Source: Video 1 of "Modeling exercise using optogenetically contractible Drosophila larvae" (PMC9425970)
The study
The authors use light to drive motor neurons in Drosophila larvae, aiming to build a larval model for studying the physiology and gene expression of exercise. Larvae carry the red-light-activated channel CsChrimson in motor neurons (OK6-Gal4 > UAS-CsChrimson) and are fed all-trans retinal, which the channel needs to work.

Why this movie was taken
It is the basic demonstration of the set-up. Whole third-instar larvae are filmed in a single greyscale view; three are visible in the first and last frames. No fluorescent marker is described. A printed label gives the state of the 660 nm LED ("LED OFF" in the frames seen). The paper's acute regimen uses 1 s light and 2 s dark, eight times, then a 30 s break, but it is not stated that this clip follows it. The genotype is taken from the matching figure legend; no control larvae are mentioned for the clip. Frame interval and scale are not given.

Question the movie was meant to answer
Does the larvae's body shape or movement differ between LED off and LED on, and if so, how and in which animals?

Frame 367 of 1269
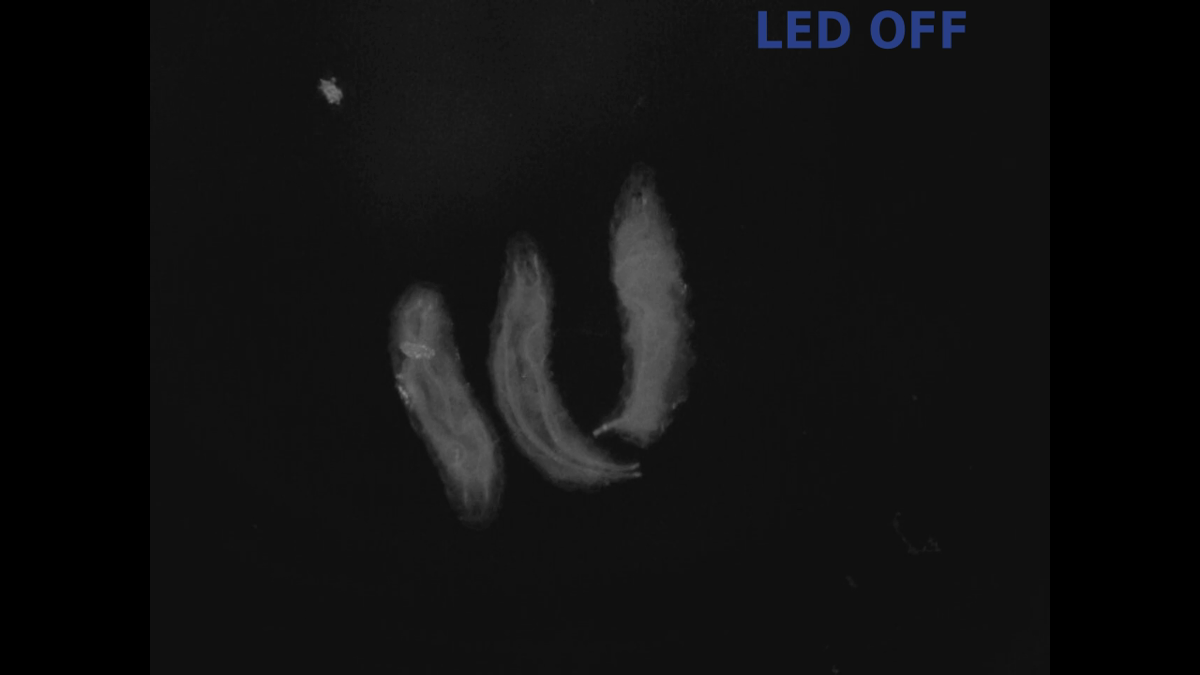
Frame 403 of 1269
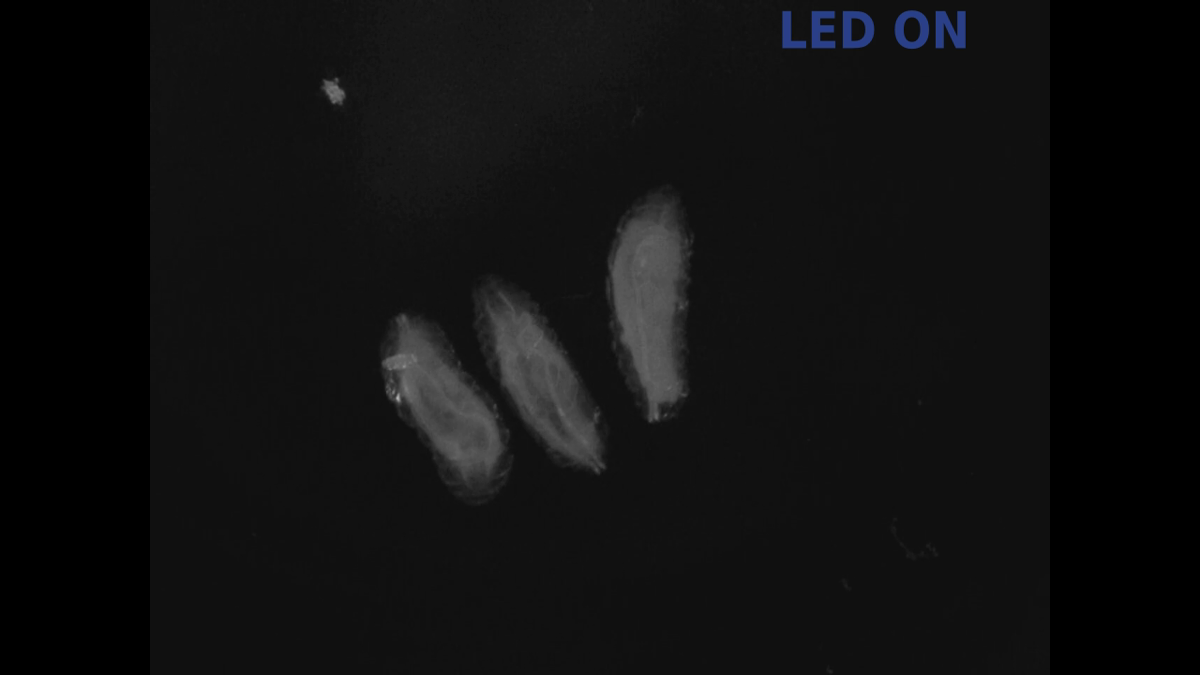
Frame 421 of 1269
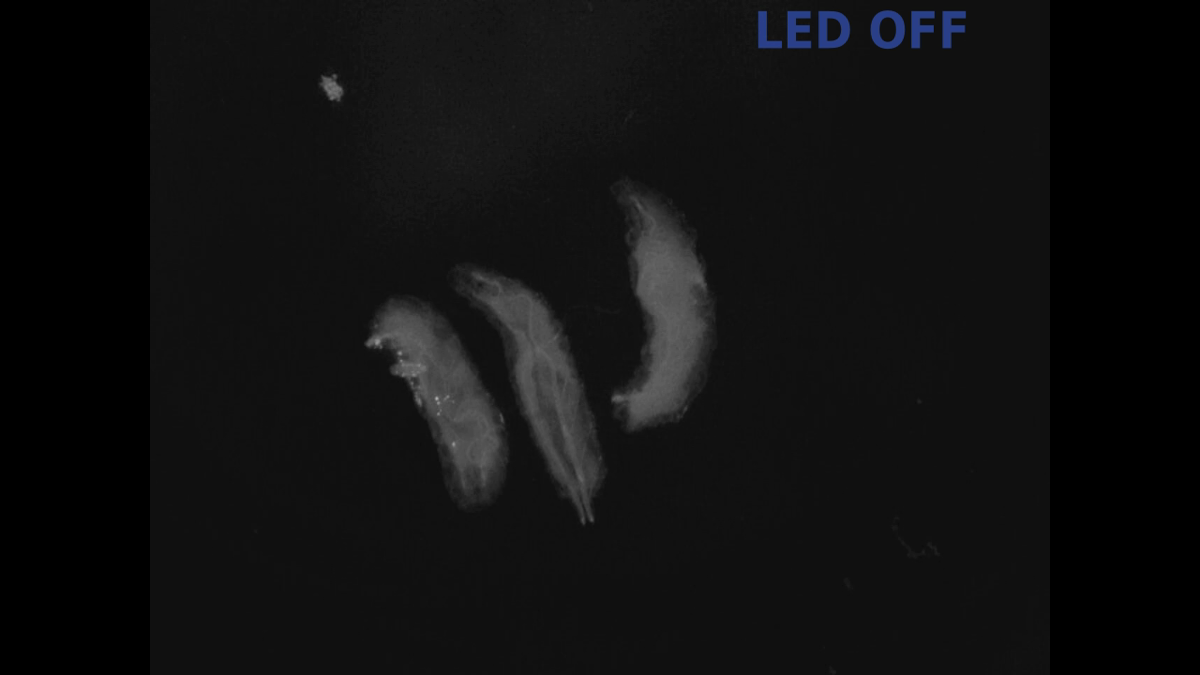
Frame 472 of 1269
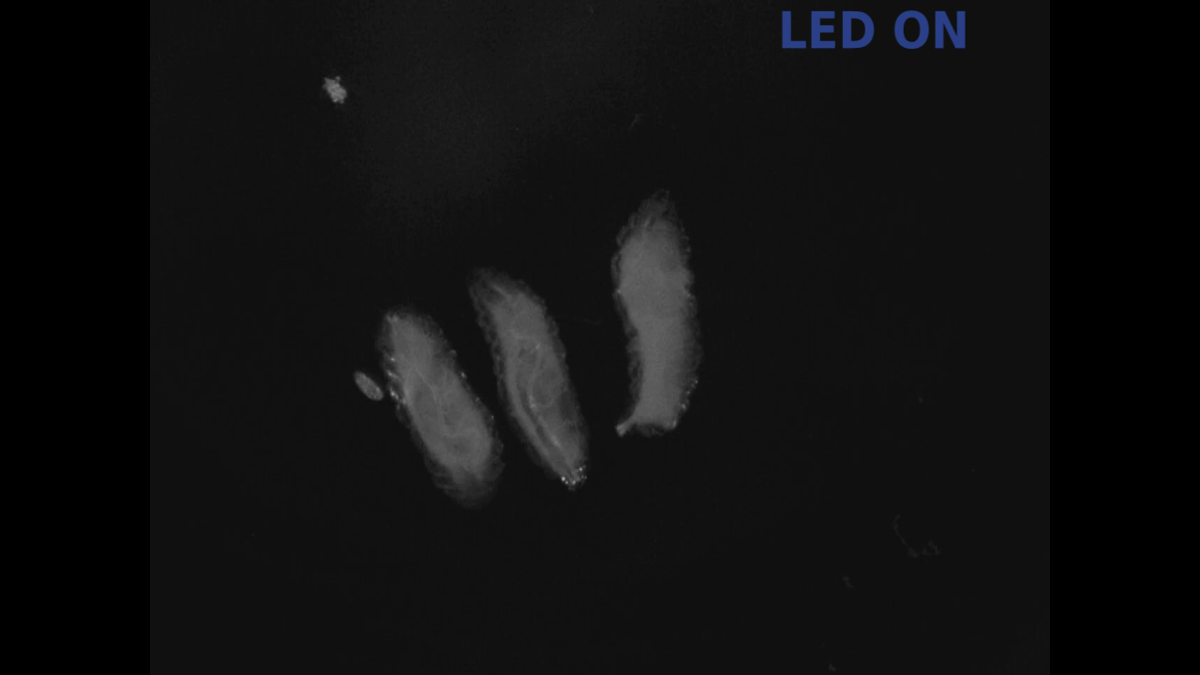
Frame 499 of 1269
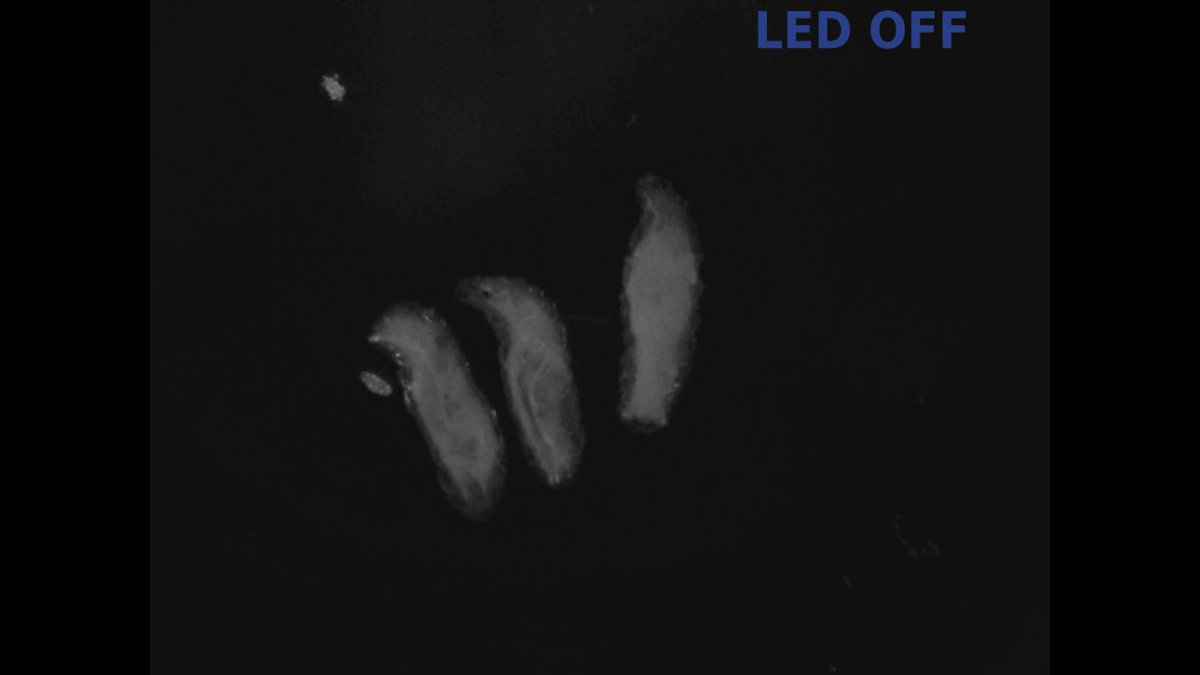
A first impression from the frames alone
Right-hand larva appears to roll onto its side as the first contraction is released and never rights itself. Seen: up to about 318 its paired tracheal trunks or a midline pair of lines are visible. By 353 the trunk is uniformly milky with the trunks hidden, and it stays so through 1234. From then on the spiracle stalk leaves the inner, concave corner of a blunt tail, while bright dots line the outer, convex edge in later frames. Established: posterior spiracles sit dorsally, denticle belts are ventral, and larvae normally right themselves. Inference: the animal is seen from the side, with its back toward the middle larva. The imposed contraction or its uneven release may have rolled it, and righting then failed or was not attempted. If so, its later C may be dorsal flexion, not the left-right turn the notes assumed.

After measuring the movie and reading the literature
Larvae tip onto their sides after forced contraction
In one film of three fly larvae whose motor neurons were driven by light, all three turned about their long axis during or just after a light pulse; two were still lying over with their backs to one side when the film ended, and the third slowly righted itself.

What cannot be tested comes first: this is one film of three larvae, with no controls, no side view and no second movie. The turning is seen; its cause is inferred.

The right-hand larva does roll. Before light its paired tracheal trunks, which mark the back, lie near the midline. During the first pulse (292-318) they move into the left half. As the pulse is released, the spiracle stalk, also dorsal, swings to the left corner of a blunt tail, and by 352 no trunk pair is visible. Cross-body texture stays below its pre-light minimum in 151 of 151 measured frames from 319 on. The bend that follows, with spiracles on the concave side, is best read as a dorsal arch.

The other two turn as well. The left larva rolls at 415-421, when the second pulse is released, and an oval object lying across its back is carried to the left edge. The middle larva tips within about 12 frames of the first light, levels before the second pulse, tips again and is level at 1072. So 3 of 3 rotate, 2 of 3 are still over at the end, and 1 of 3 rights itself.

Several measurements limit this. Contraction alone lowers texture a little, and the left larva dipped below its minimum after the first pulse without rolling. It withstood that pulse. Two larvae tip partly back during later pulses. Trunk positions in the right larva wandered before light. No roll angle could be measured in the two rolled animals. The dots on the convex edge may be debris.

My preferred cause is mechanical: a larva contracted into a barrel loses its grip and tips. All three backs face the same way in the dish although one animal points the other way, which suits a tilt or flow, but that could be chance with three animals. Uneven muscle release remains a serious rival, and the partial return during re-contraction favours it somewhat. Why two larvae do not right is open. Normal righting takes 3-5 s; the dark period here is about 25 s only if each pulse is 1 s.

The passages read of the source paper, Figs 1 and 2 and the supplement text do not describe it. The nearest known result is PMC7572528, where muscle-driven larvae contract, roll onto their sides and stay in a C-shape. Left as new are the motor-neuron version, persistence after light-off in two larvae, and recovery in one. This is a modest caution for scoring posture in this model. Unstimulated and genetic controls, filmed also from the side on a gripping surface, would decide it.

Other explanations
1. No roll, trunks hidden by focus, exposure or contraction: about 3%. The spiracles and the carried oval change side, and the middle larva keeps high texture in the same frames.
2. Uneven muscle drive or uneven release (one side, or dorsal muscles stronger) twists the body: about 30%. For: dorsal arch after release; roll of the left larva and completion in the right larva at release; partial return on re-contraction. Against: shared direction in the dish rather than the body (n = 3).
3. Active nociceptive-type rolling or light-evoked escape: about 8%. No full or repeated turns seen.
4. Spontaneous turning unrelated to light: about 7%. About 290 frames without it, then 3 of 3 within 130 frames; but no unstimulated control, and the right larva wandered before light.
5. Why 2 of 3 stay over (fatigue or depolarisation block, no grip in liquid, or no drive to right from the side): cannot be separated. The middle larva rights and bends late in the film, so lasting block is not general.

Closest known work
Nearest: PMC7572528 (opened, passages). Muscle-driven G7 > CsChrimson larvae contract, roll onto their sides and remain immobilised in a curled C-shape. Same: imposed contraction, roll to the side, C-shape. Left as new: a motor-neuron driver (that paper's OK6 > CsChrimson passages give contraction and lost crawling, no roll), two of three larvae still over about 770 frames after light-off, and one that recovers.
PMC4938655 (opened, passages): activating all motor neurons gives rigid paralysis; activating aCC/RP2 gives dorsal contraction with head and tail lifted. Same kind of dorsal flexion; no side-lying in the passages read.
PMC13600696 (opened, passages): self-righting takes about 3-5 s and needs anterior dorsal contact without ventral anterior contact; no forced contraction.
PMC6029800 (opened, passages): slower recovery after ChR2-XXL in motor neurons than in muscle; no roll in passages.
PMC13183466, PMC4971487 (opened, passages): contraction assays; no roll in passages.
PMC13615696 (abstract only): active nociceptive rolling.

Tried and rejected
First segmentation script failed on a missing label; first straightening script returned nothing; both rewritten. Roll angle of the right and left larvae: not measurable by gap tracking. Texture as sole evidence: rejected, because contraction lowers it too; spiracle position and the carried oval are the independent signs, judged by eye. Denticle identity of the edge dots: not resolvable. Global focus, exposure or display scaling: rejected by the middle larva in the same frames. Near-identical frames (63, about every eighth kept frame) look like frame-rate conversion and do not affect posture.

